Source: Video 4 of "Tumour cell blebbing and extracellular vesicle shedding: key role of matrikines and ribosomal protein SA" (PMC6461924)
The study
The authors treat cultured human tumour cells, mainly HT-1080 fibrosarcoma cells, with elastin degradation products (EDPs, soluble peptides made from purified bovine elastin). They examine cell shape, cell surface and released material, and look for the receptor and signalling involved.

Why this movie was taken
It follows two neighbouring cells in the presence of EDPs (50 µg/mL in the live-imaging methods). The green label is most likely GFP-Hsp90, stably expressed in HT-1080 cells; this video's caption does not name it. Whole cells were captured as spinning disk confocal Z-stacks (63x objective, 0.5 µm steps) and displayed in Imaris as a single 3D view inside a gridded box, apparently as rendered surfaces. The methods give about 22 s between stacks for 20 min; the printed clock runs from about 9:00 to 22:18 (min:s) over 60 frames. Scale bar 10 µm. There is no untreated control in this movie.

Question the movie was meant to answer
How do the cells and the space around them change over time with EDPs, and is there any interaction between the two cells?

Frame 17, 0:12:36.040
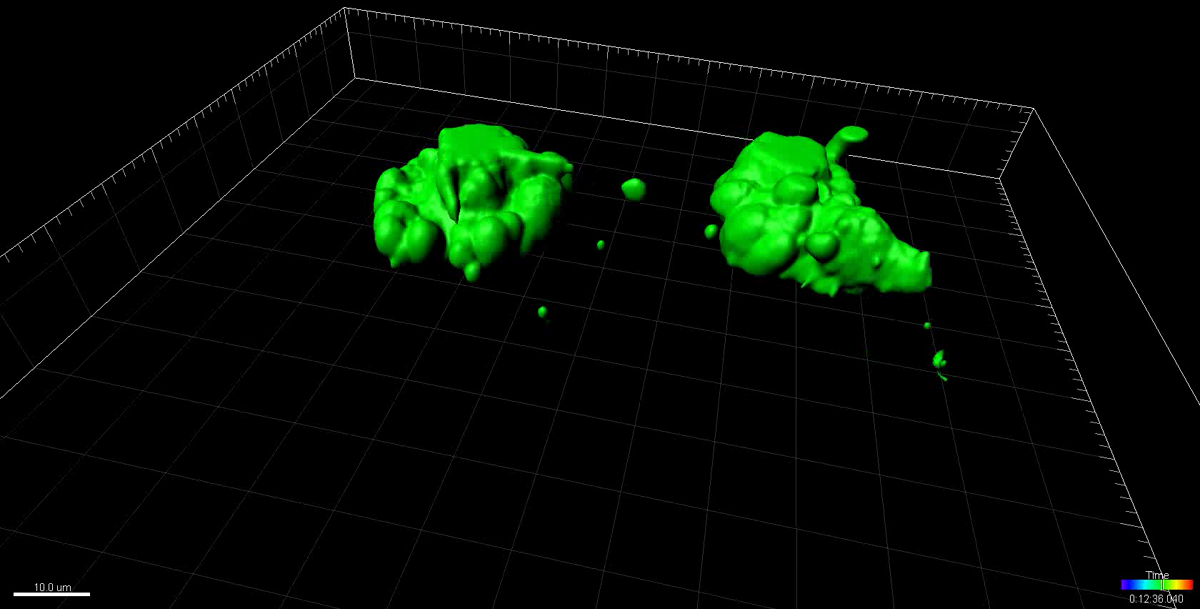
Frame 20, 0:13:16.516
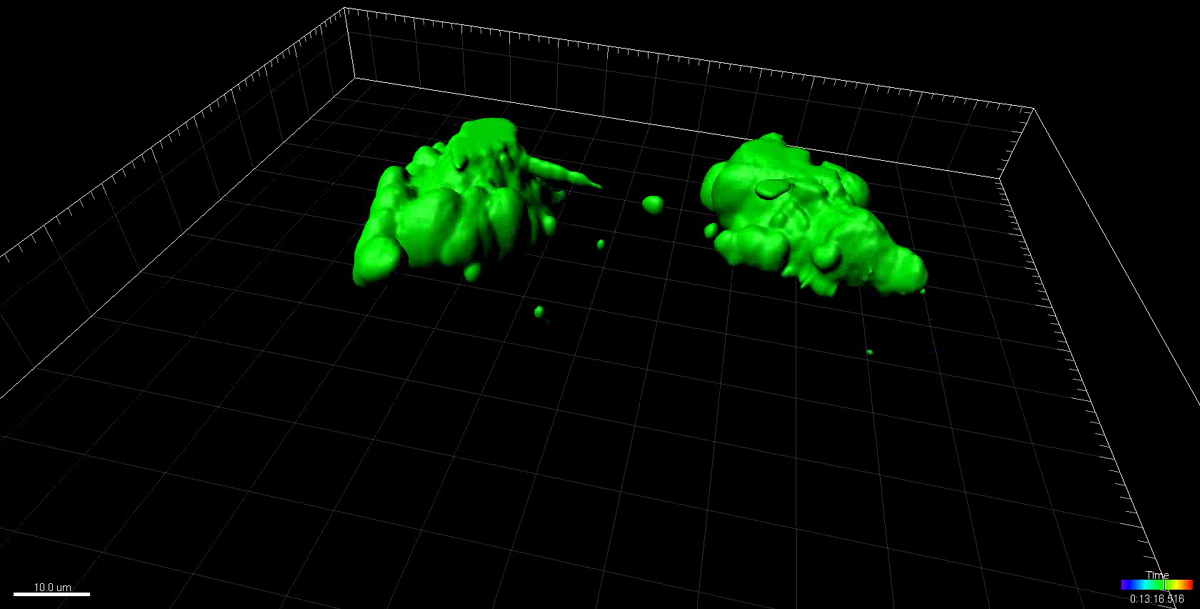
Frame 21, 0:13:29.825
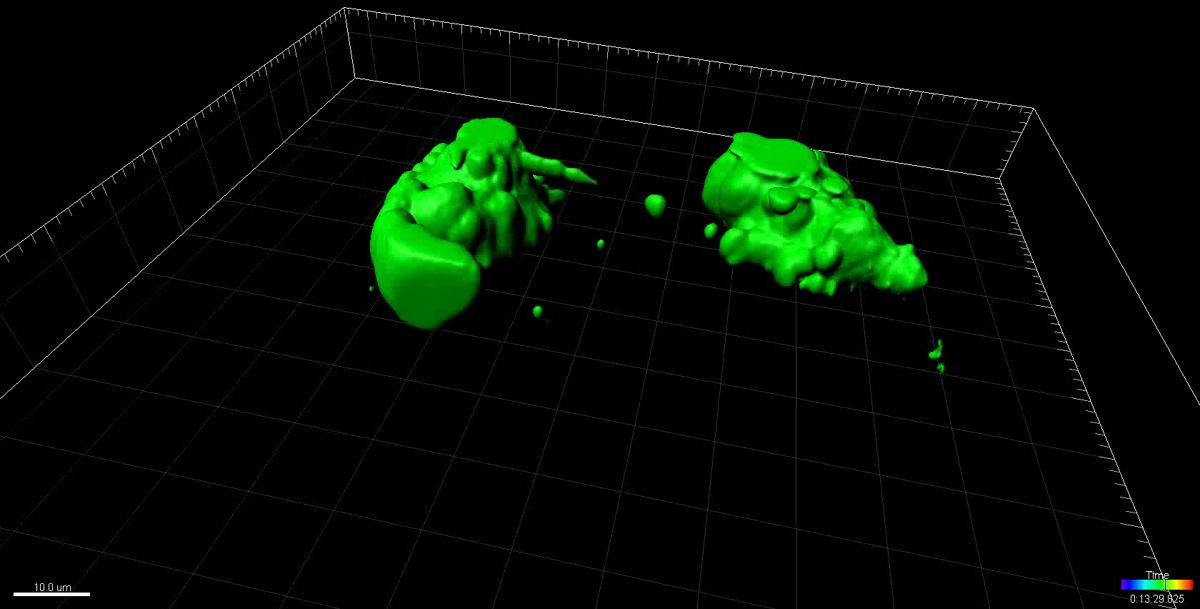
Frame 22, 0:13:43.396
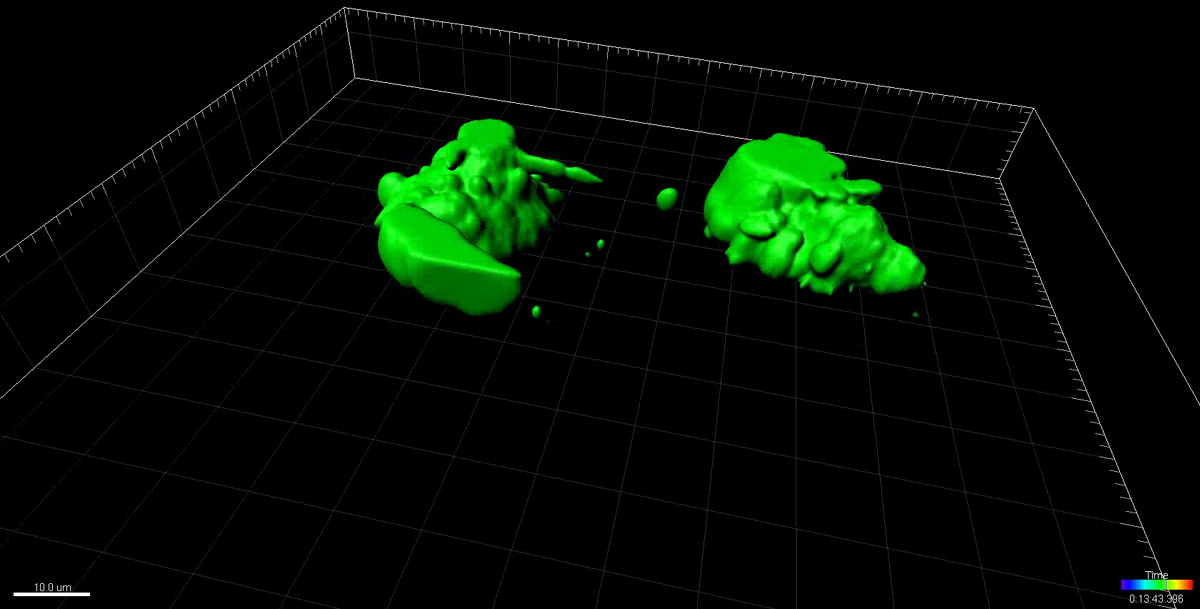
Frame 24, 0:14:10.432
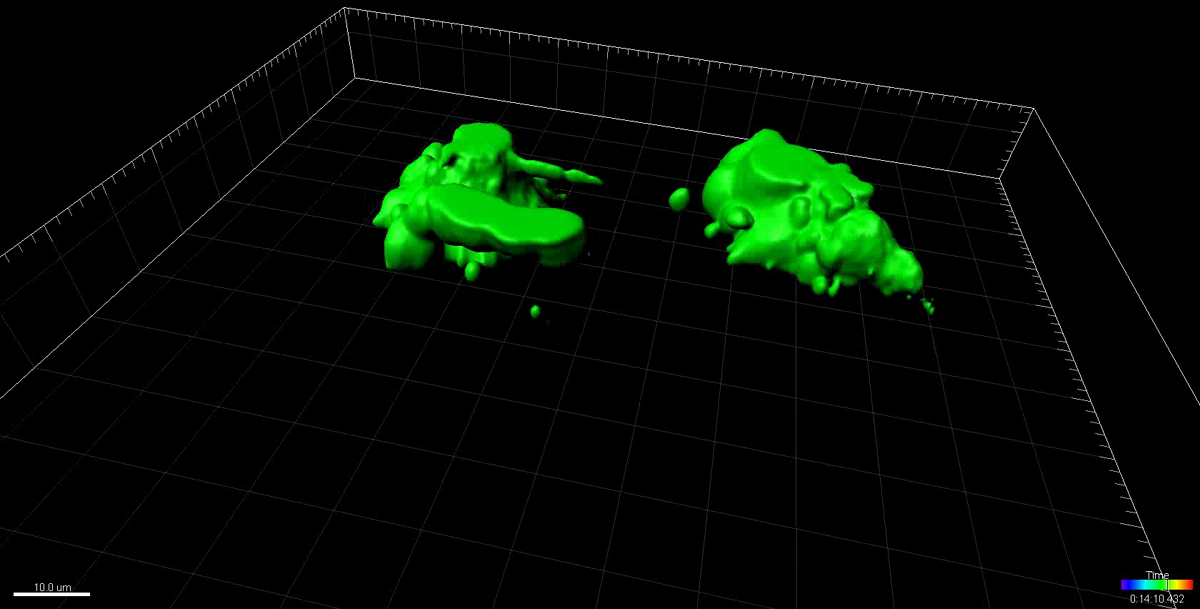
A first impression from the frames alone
The shed bodies may be pearls moving along one continuous tube too thin to render. Seen: one process, leaving high on the left cell, makes four beads. Three take nearly the same route to the neighbour at different times, while the fourth crosses a visible gap backwards and rejoins. Known: thin membrane tubes can form pearls, and bulges can travel along cell-to-cell nanotubes. A cytosolic label such as the probable GFP-Hsp90 would leave the thin stretches below the surface threshold. Inference: the process may not end at its visible tip, and visible shedding could be transport on an existing bridge or retraction fibre. The shared route, the bead's return and the missing jitter fit this together. No bridge is visible, so it remains a hypothesis.

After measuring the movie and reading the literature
"Shed" tumour-cell bodies still move with their stalk
In one pair of tumour cells, three blobs that seem to break off and drift to the neighbour keep swaying in step with the stalk they left, which suggests they still hang on a thread too thin for the movie's surface rendering to show.

The movie was published as evidence that a tumour cell treated with elastin fragments sheds vesicles that reach its neighbour. Are the bodies really free? First, the limits: no strand is seen, no membrane label or cutting test exists, and all motion evidence is one cell pair.

The sequence is real. One slender process releases three rendered bodies (frames 15, 33, 45), and each crosses about 13 µm to the same side of the right cell. None steps backwards. Random movement per frame is 0.3-0.7 µm, where free bodies of that size should move 2.6-3.5 µm. Smooth travel alone does not prove a tube: a floor body also moves persistently. Routes agree only within 2.9 µm, and the fourth body's 'return' could be the stump lengthening.

The decisive test was sway. A truly cut body should ignore the stump's sideways movement. Instead 3 of 3 bodies follow it: 29 of 37 steps go the same way, with correlations of 0.63, 0.85 and 0.80 (pooled 0.72), at zero lag only and absent from the floor body and right cell. The left cell's top sways too, but adds nothing once the stump is accounted for (coupling stays 0.68). Static bodies hold still, so this is not stage shake. Against this, the first stump measure, its tip, gave only 0.34, and oscillating sway makes the p values optimistic.

Fresh bodies are teardrops pointing back at the stump, which throws hairline tips towards them. Video 7 shows that this rendering drops and restores a neck on a process that never leaves. The paper's supplementary figure 2 has very faint, unremarked lines between two treated cells. By contrast, a body crossing in Video D shows no thread.

The best reading is a tether below the surface threshold (0.72). Whether it reaches the neighbour is open (0.42): sway does not fade steadily towards the right cell, as it should on a pinned line. Local flow is the strongest rival. Membrane identity, cytosol delivery and any role of the elastin fragments are untested.

The paper describes shedding then fusion or uptake and does not raise a tether. 'Gondolas' travelling on thin membrane tubes are known, as are beads shearing off strings in dying monocytes, so this is a new case of a known kind. It questions the paper's main live example of vesicle exchange and leaves its isolated-vesicle data untouched. Low-threshold projection of the raw stacks, or a membrane dye, would settle it.

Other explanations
1. Free extracellular vesicles, as the paper says (0.1). For: visible gap, later contact with the neighbour; vesicles are isolated biochemically elsewhere in the paper. Against: random motion about 4-11 times below free diffusion, no backward steps, coupled sway.
2. Local fluid flow sways stump and bodies together (0.12), the strongest rival. For: gives zero-lag coupling; left cell top sways with the stump (0.63); floor bodies sit in slow fluid and are imperfect controls. Against: left cell top adds nothing once the stump is held fixed (-0.18); right cell top and tip do not share the motion; body x-steps do not follow. Not excluded.
3. Stage, z-step or rendering shake. Against: two static bodies hold position (to about 0.3 px for the one measured). Excluded as main cause.
4. Travel on a matrix fibre or surface track not joined to the process (about 0.06). For: a floor body also moves persistently (alpha 1.83, 53 frames), so low jitter alone does not prove a tube. Against: sway follows the stump.
5. A tether held only by the source cell, not a bridge: inside the best explanation; the gain pattern cannot separate it from a full bridge.

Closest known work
Nearest: PMC6627088 (passages opened), a review of tunnelling nanotubes: small 'gondolas' travel along thin membrane tubes attached to giant vesicles and fuse at the end; nanotubes with gondolas lie between human urothelial line cells. Same: swelling moving on a thin, hard-to-see tube. Left as new: motion evidence that bodies published as shed vesicles in one EDP-treated HT-1080 pair remain coupled to their source.
PMC4490561 (passages opened): apoptotic monocytes make beads-on-a-string whose beads shear off. Differs: apoptosis, beads detach; the source paper finds no caspase-3 cleavage.
PMC9806176 (passages opened): T24 nanotubes behave like tensed membrane tubes, easily bent. No travelling beads in the passages read.
PMC7018976 (abstract only): model of beaded nanotubes. PMC6334941 (abstract only): theory of solid bodies moving in tethers.

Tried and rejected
Stump tip height as reference: weaker coupling (0.34), since tip position changes as the stump lengthens; fixed-x stump height was the second measure tried. Automatic tip tracking failed in several frames and was replaced in a check. Faint signal in the gap: only compression noise. Body x-steps against tip x-steps: none (0.20, -0.26, -0.31). Two bodies in flight: too few shared steps. 'Missing jitter' as proof of a tube: rejected, because a floor body also moves smoothly. Fourth body's backward crossing: not secure.

